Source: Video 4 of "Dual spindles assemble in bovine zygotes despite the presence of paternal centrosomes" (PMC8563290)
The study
The authors use immunofluorescence and live light-sheet microscopy of in vitro-fertilised bovine zygotes, which inherit centrioles from the sperm, to study how microtubules are organised around the two parental genomes (each in its own pronucleus) in the first division.

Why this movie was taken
In one zygote the two pronuclei lay about 60 µm apart. This movie shows only the volume around the leading pronucleus (PN1, the first to undergo nuclear envelope breakdown); companion movies show the other pronucleus and the whole zygote. No drug treatment. Magenta: H2B-mCherry, chromatin. Green: microtubules; the caption says EGFP-MAP4 (microtubule lattice), but the figure legend for the same zygote says EB3-mEGFP2 (growing microtubule tips), so the marker is unsure. Markers were expressed from mRNA injected at the pronuclear stage. Single panel, 3D imaging every 2.5 min; recording starts 2.5 min before PN1 envelope breakdown. The printed clock runs from 0 to 1 h 52 min 30 s. Scale bar 10 µm.

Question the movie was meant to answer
How are microtubules and chromosomes arranged around this one pronucleus over time, and what happens to them during mitosis?

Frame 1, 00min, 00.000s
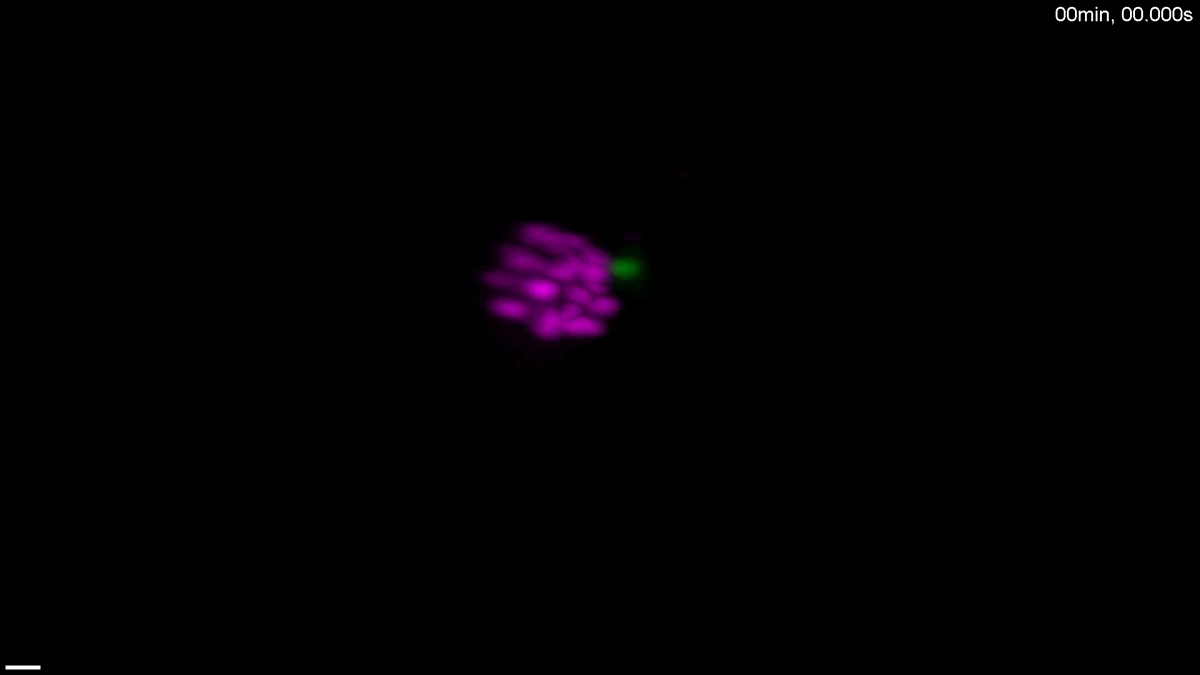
A bovine zygote enters its first mitosis with two separate parental genomes, each in its own pronucleus. The sperm supplies the centrioles, which normally build two centrosomes. These nucleate microtubules and, in other zygotes, usually lie between the adjoining pronuclei. Once the envelopes break down, microtubules enter, capture kinetochores and organise a bipolar spindle. In this zygote the pronuclei are about 60 µm apart, so the centrosomes may not be able to serve both genomes equally. The movie asks what array forms around PN1 alone and whether it can align and segregate one parental chromosome set.

PN1 is in late prophase. Its chromatin has already condensed into separate H2B-labelled rods, spread through a rounded volume. By the printed bar this is about 30–35 µm across, but the whole-zygote recording of the same embryo makes PN1 only about half that size, so true lengths here are probably about half those read from the bar. The envelope is unlabelled, but by the recording's timing it should still be intact for another 2.5 min, which fits the absence of visible microtubules among the chromosomes. Microtubules are concentrated in a single compact focus against one side of PN1, probably a centrosomal aster docked on the envelope. The frame cannot tell whether it holds one centrosome or two unseparated ones. The chromosomes are packed somewhat more closely on that side, perhaps reflecting the centrosome-directed clustering reported in bovine and human zygotes. Whether PN1 is maternal or paternal is not shown.

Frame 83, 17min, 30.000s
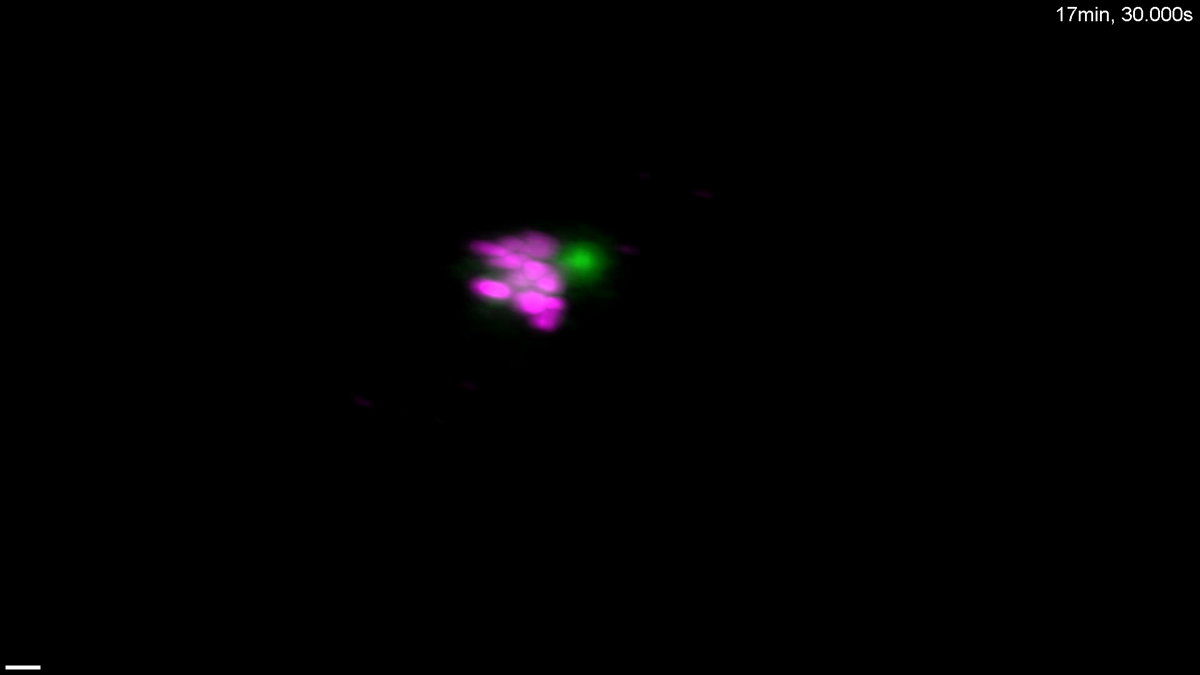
PN1 has passed from prophase into prometaphase, and its microtubules are building a lopsided array, strongest at one side. Envelope breakdown, due about 2.5 min in, lets microtubules reach the chromosomes. The aster grew from about 8 to 11 µm across its bright core, was brightest at around 10–12 min, and sent microtubules into the former nuclear space. By 17.5 min it is dimmer, while a weaker microtubule mass has filled the whole chromosome region. From 12.5–15 min this mass surrounds the chromosomes and reaches their far edge, with a bright patch of its own away from the aster. Microtubules may therefore already be forming or gathering around the chromosomes, although growth from the aster could also supply them. Kinetochore attachment is not resolved.

The chromosomes gathered into a tighter mass. At 10–12 min most lay farther from the aster, with a small group apart and microtubules growing between the two; by 17.5 min this gap has closed and the mass again abuts the aster. Early pushing by growing microtubules, then kinetochore capture and pulling, could explain this. No second focus is visible opposite, so PN1 has no clear bipolar spindle yet; chromosome-nucleated microtubules might still supply another pole.

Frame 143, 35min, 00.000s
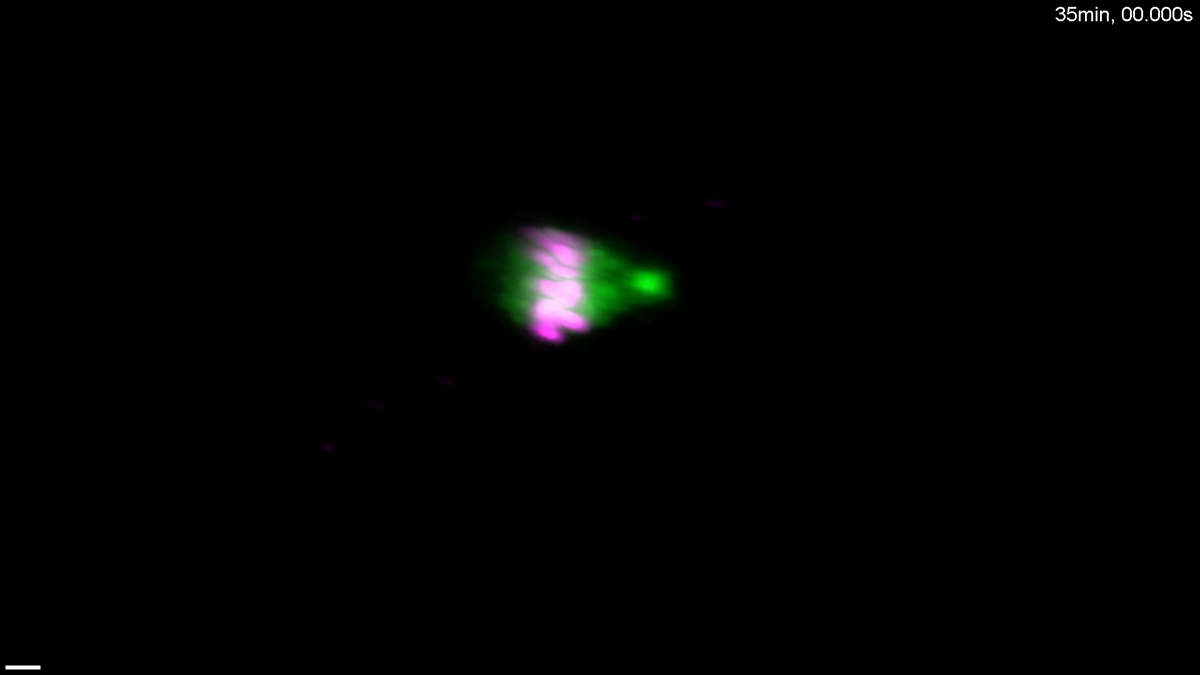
PN1 has built a two-sided but asymmetric spindle and aligned its chromosomes into a metaphase-like plate. Microtubules were already thin on the far side at 17.5 min; from 20 to 25 min they increase both among the chromosomes and beyond them, while the aster begins moving outward. By 27.5 min microtubules fill the gap this opens on the aster side, and both arrays are dense by 32.5 min. The focus now lies about 27 µm from the chromosome centre, up from about 18 µm, and the mass has narrowed along the spindle axis from about 24 to 17 µm.

The aster side tapers to one compact pole, whereas the opposite side stays broad, with no bright focus. Microtubules accumulating around the chromosomes before the aster has moved far supports the earlier suggestion of chromosome-driven assembly, probably through RanGTP and microtubule branching, with motor-driven sliding pushing the poles apart. Alignment implies roughly balanced forces from both sides, although biorientation is not resolved. The whole-zygote recording shows a single aster beside the other pronucleus, on the side facing away from PN1, so the second centrosome is probably there.

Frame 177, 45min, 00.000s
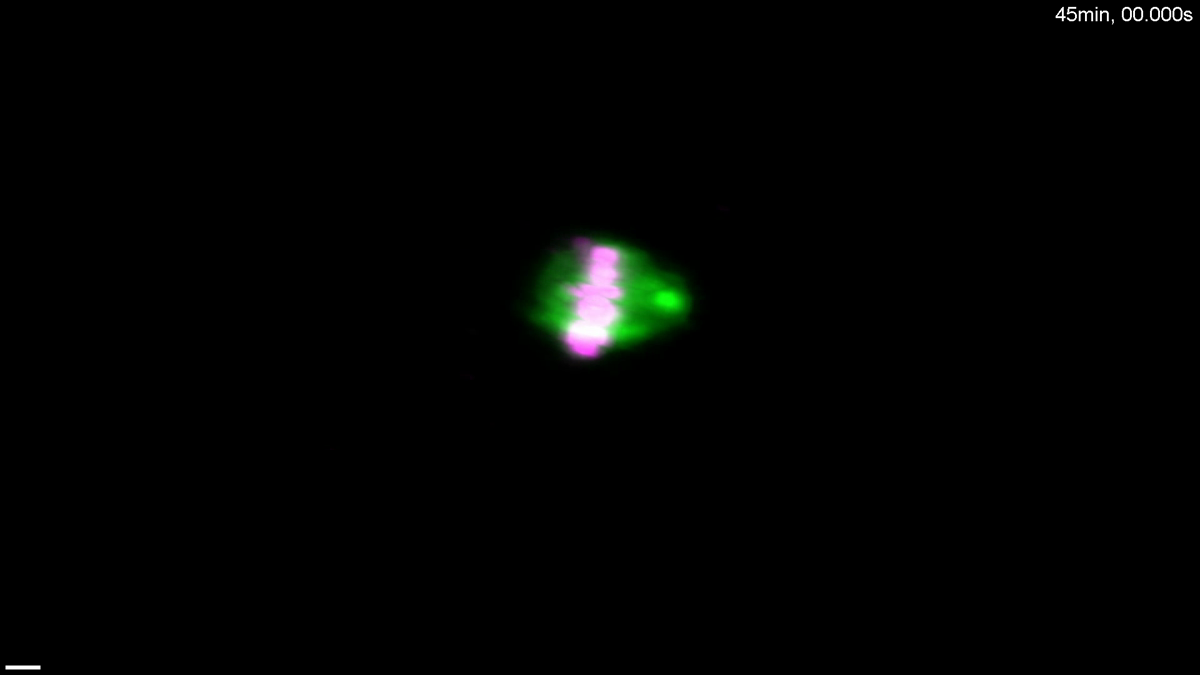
PN1 is holding a metaphase plate while its spindle becomes shorter and more nearly symmetric. By 37.5 min the distance from chromosomes to the aster pole has fallen from about 27 to 23 µm, then stays near 22–24 µm, mainly because the chromosomes move poleward. Kinetochore pull and motor-driven sliding are probably finding a new balance, although spindle tilt could contribute. The plate also becomes tighter, except for a small chromosome group lagging at one edge.

Microtubules thicken on both sides. The aster side rounds out around its focus, so chromosome-nucleated microtubules may now add to the centrosomal ones. The opposite side grows denser but converges only loosely, with no bright focus, further supporting an acentrosomal pole there. From 40 to 45 min the whole spindle shifts roughly 7 µm toward its aster side. In the whole-zygote recording the cell outline stays still while PN1 moves toward the nearby cell surface, so the spindle is travelling through the cytoplasm, perhaps because dynein pulls on astral microtubules.

No sister-chromatid separation is visible, so anaphase has not begun. Incomplete attachments may be sustaining the checkpoint, but this movie cannot test that.

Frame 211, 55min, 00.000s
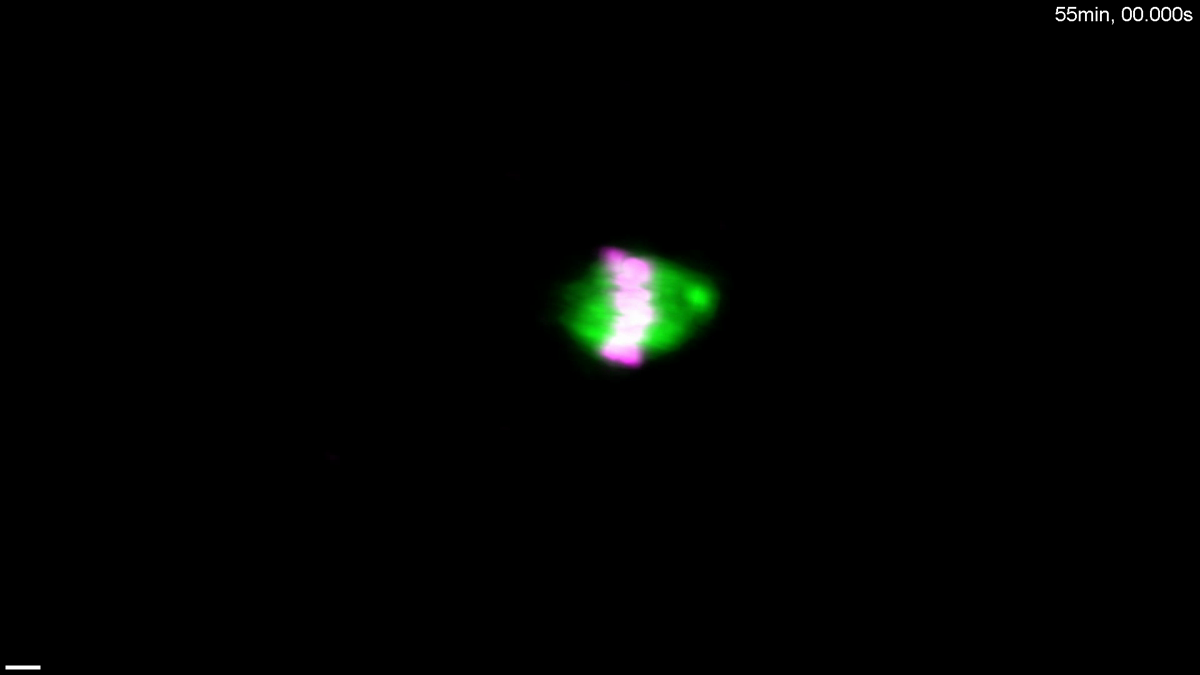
PN1 remains in metaphase, and its spindle keeps filling with microtubules while holding its asymmetric shape. Microtubule signal rises in the body on both sides of the plate, but the aster focus stands out less from it by 55 min. This supports growing microtubule production around the chromosomes, although growth from the centrosome could also contribute. The far side is denser yet still broad and unfocused, so a second centrosome there remains unlikely.

The plate stays about 33 µm across and about 21–23 µm from the aster pole, suggesting nearly balanced forces. A small chromatin projection in mid-plate at 45 min has merged into it by 50 min, consistent with continuing congression, while a small group at one edge remains offset toward the far side.

The whole spindle moves another 8–10 µm toward its aster side, again while the cell outline stays still in the whole-zygote recording. Its steady approach to the nearby cell surface fits cortical dynein pulling on astral microtubules, but cytoplasmic flow remains possible.

Sister chromatids have not visibly separated, so anaphase is still pending.

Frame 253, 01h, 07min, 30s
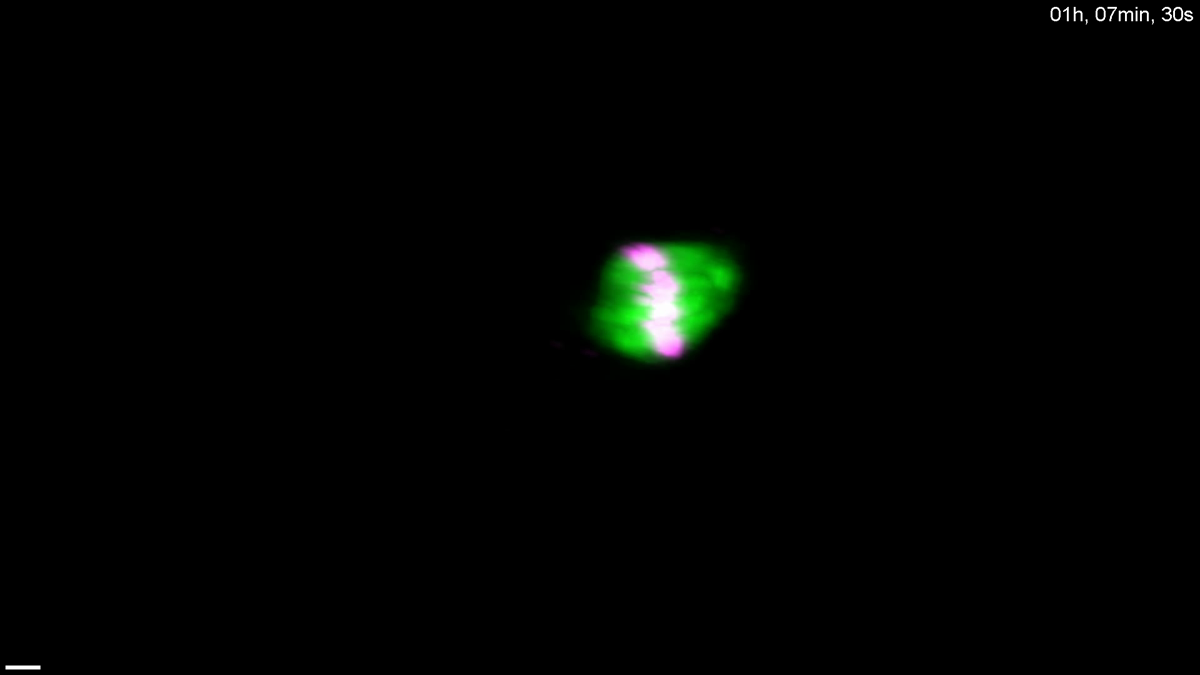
PN1 is still in metaphase, and its spindle is changing from a tapered shape into a broad barrel. Between 55 and 67.5 min the aster side widens until its focus is only a small, fainter spot within a broad end. The far side fills out to nearly the plate's width, still without a focus. This strengthens the case that chromosome-driven microtubules now make up most of the spindle, with the centrosomal aster contributing less, although weaker nucleation or a different viewing angle could also dim the focus.

The lagging edge group joins the plate by about 60–62.5 min, so congression continues. At 65 min a group at the opposite edge sits toward the far side and is back in line by 67.5 min, probably an attachment adjustment or oscillation.

The spindle drifts about 9 µm further toward its aster side and its axis turns roughly 10–15°, so cortical pulling or cytoplasmic flow may also be turning it. Sisters have not visibly separated about 65 min after envelope breakdown; a sustained checkpoint is possible but untested here.

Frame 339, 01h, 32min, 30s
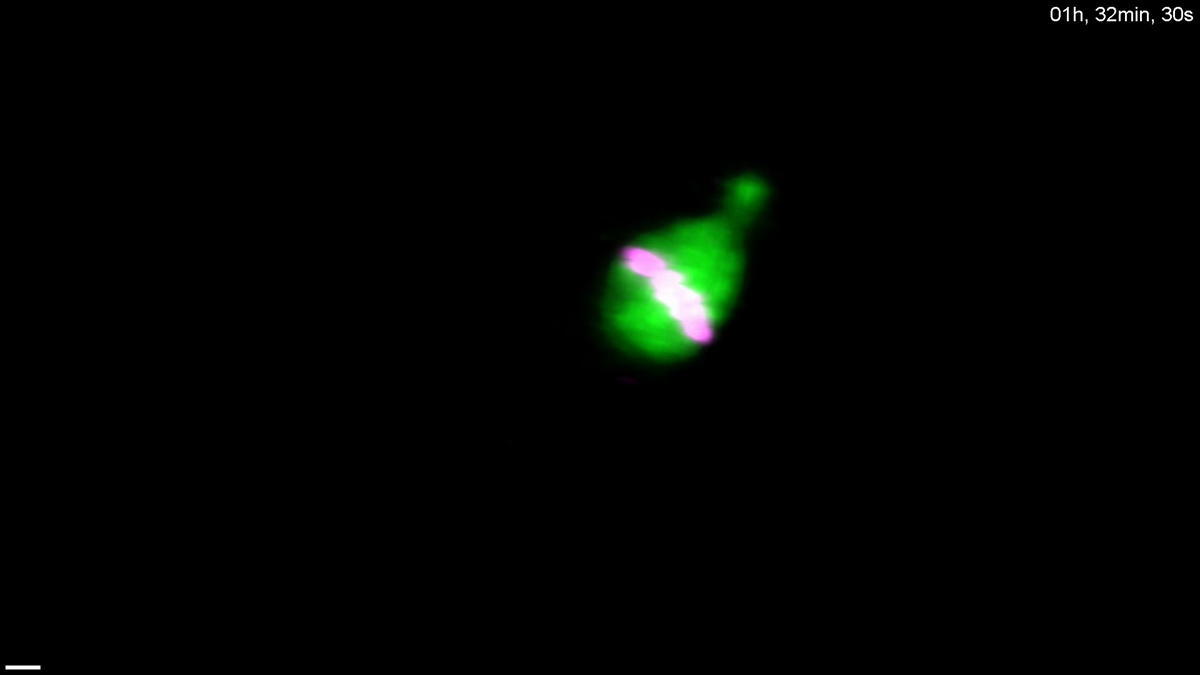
PN1 remains in metaphase while its one bright aster pulls away from an otherwise stable spindle. The focus stands out again by 1 h 10–12.5 min, the barrel tapers toward it, and by 1 h 27.5 min only a narrow microtubule neck joins them. Its distance from the plate rises in two steps: from about 20 to 25 µm by 1 h 12.5 min, then, after a short pause, from 1 h 20 min to 38 µm. In the whole-zygote recording this carries the aster toward the nearby cell surface. Cortical dynein pulling on astral microtubules could drag a centrosome outward if its link to the pole is weak; outward sliding is possible too, and tilt may add to the apparent distance. In another zygote of this study, with adjoining pronuclei, both asters also sit apart from a rounded metaphase spindle, so loose centrosome coupling may be common at this division.

The spindle body does not collapse: it rounds up with dense microtubules on both sides of the plate, strongly supporting largely chromosome-driven assembly. The renewed focus suggests the earlier dimming was partly masking or viewing angle rather than lasting loss of nucleation.

The plate turns about 25° as the aster swings round, consistent with torque through the neck, yet its centre moves only about 4–5 µm. The chromosomes form a smoother, tighter plate, with no visible sister separation 90 min after envelope breakdown.

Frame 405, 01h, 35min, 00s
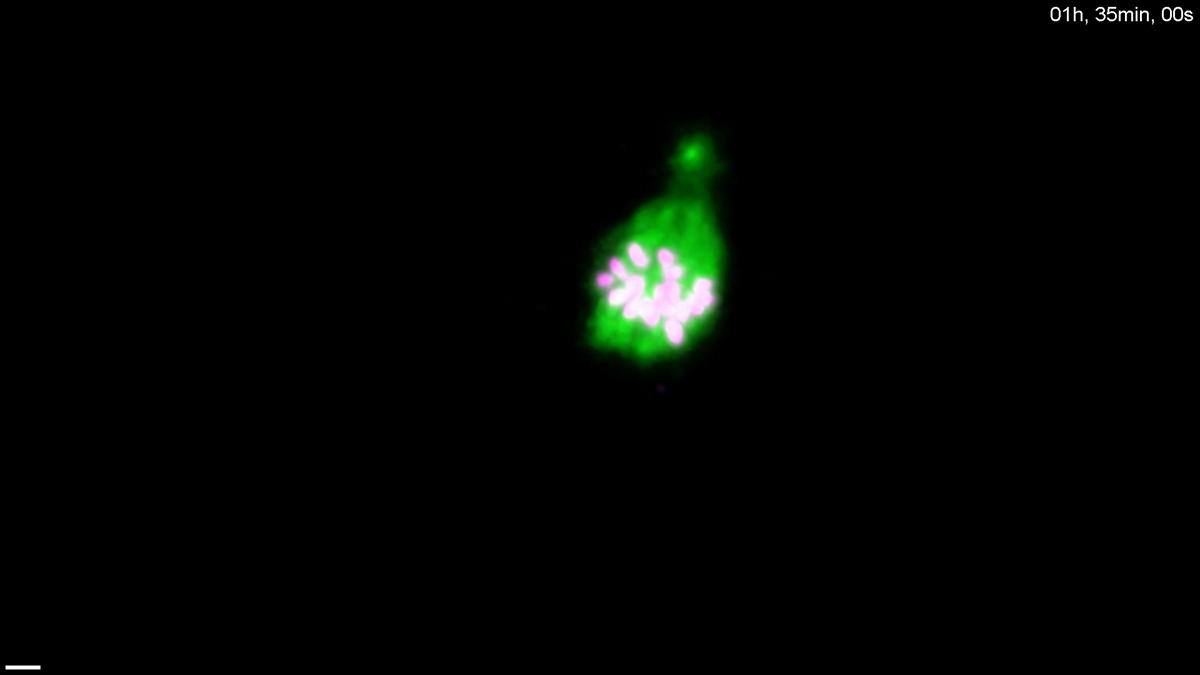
PN1 is still in metaphase: the clock holds at 1 h 35 min while the view rotates, so the apparent scattering of its chromosomes is the plate turning from edge-on toward face-on, not anaphase or loss of alignment. The thin line is really a disc of separate, short chromosomes, with a sparsely filled region inside that suggests a ring or horseshoe. In other cells, spindle microtubules through the centre can hold chromosomes in such a ring; here that is a guess. No two separating chromosome sets appear from any angle.

The second viewpoint also tests spindle shape. The aster still stands apart on its narrow microtubule neck, roughly 40 µm from the plate centre, so its displacement is not a product of tilt. The opposite side again ends broadly in several ragged bundles without a bright focus, which strengthens the case for an acentrosomal pole. The spindle therefore has one centrosome-like focus, now largely outside its main body, while the chromosomes remain aligned.

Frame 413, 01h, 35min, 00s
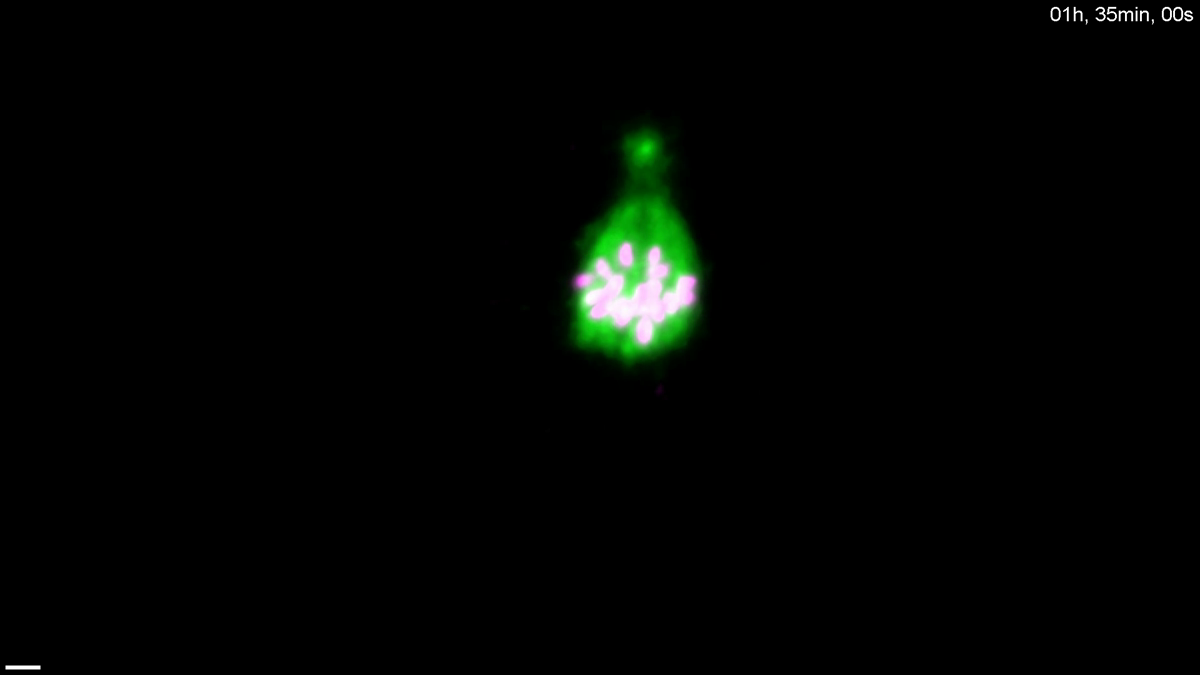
PN1 has not moved on in mitosis: the clock still reads 1 h 35 min and only the viewing angle has changed, so the metaphase spindle is the same one seen from another side. The chromosomes keep their relative places in a tilted disc, and those that seem to lie toward the aster are part of its rim rather than chromosomes leaving the plate.

This angle adds some detail on how the two ends are organised. On the aster side, microtubule bundles converge in a dome whose tip leads into the thin neck, with the aster nearly in line with it. The spindle body therefore appears to focus at its own apex, probably by motors such as dynein with NuMA gathering minus ends, while the centrosome stays tethered beyond it. The opposite end remains broad and ragged with no bright focus, further supporting a pole without a centrosome.

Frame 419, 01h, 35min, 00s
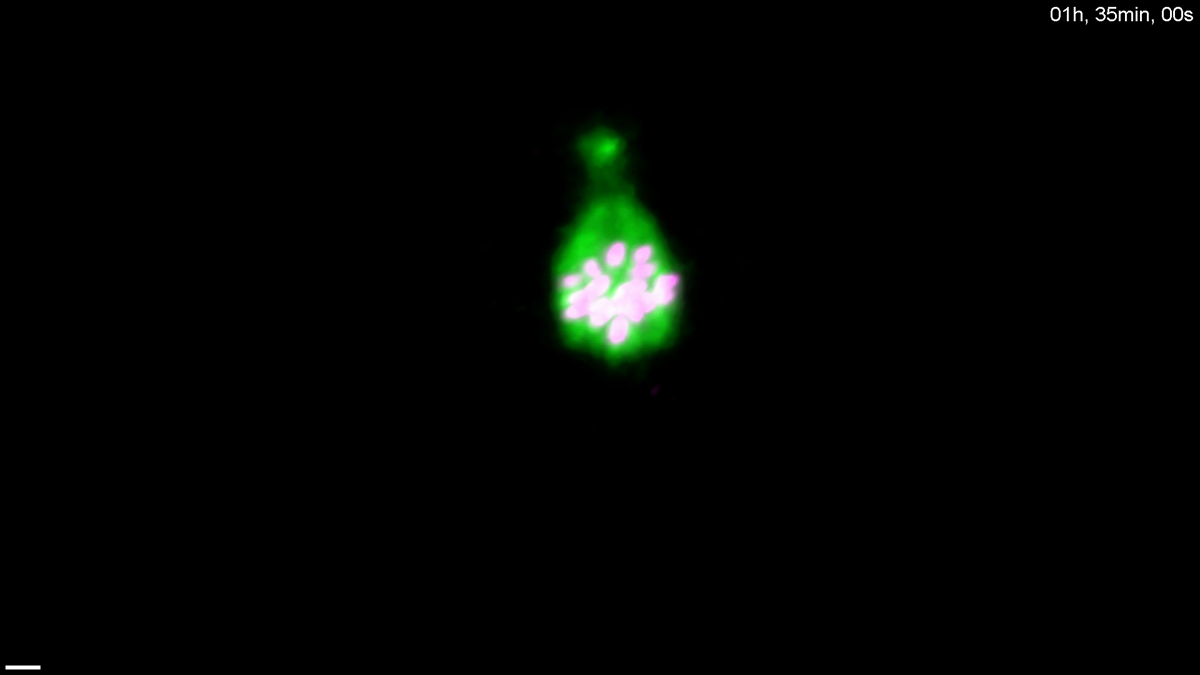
PN1 stays in the same metaphase moment, since the clock is still at 1 h 35 min and only the viewpoint turns. The shifts in chromosome spacing are therefore parallax across the tilted plate, not congression or segregation.

The new angle does help with the centrosome question. The aster shows one bright focus, set slightly off-centre in a fainter microtubule halo, and it does not resolve into two separated foci. This favours a single centrosome at this end, although a closely paired second one would be below what the movie can resolve. The aster also leans a few micrometres off the spindle's long axis, so the earlier "nearly in line" held only from that view. A flexible microtubule tether, rather than a rigid spindle pole, could probably allow such an offset. The opposite end again lacks a bright focus.

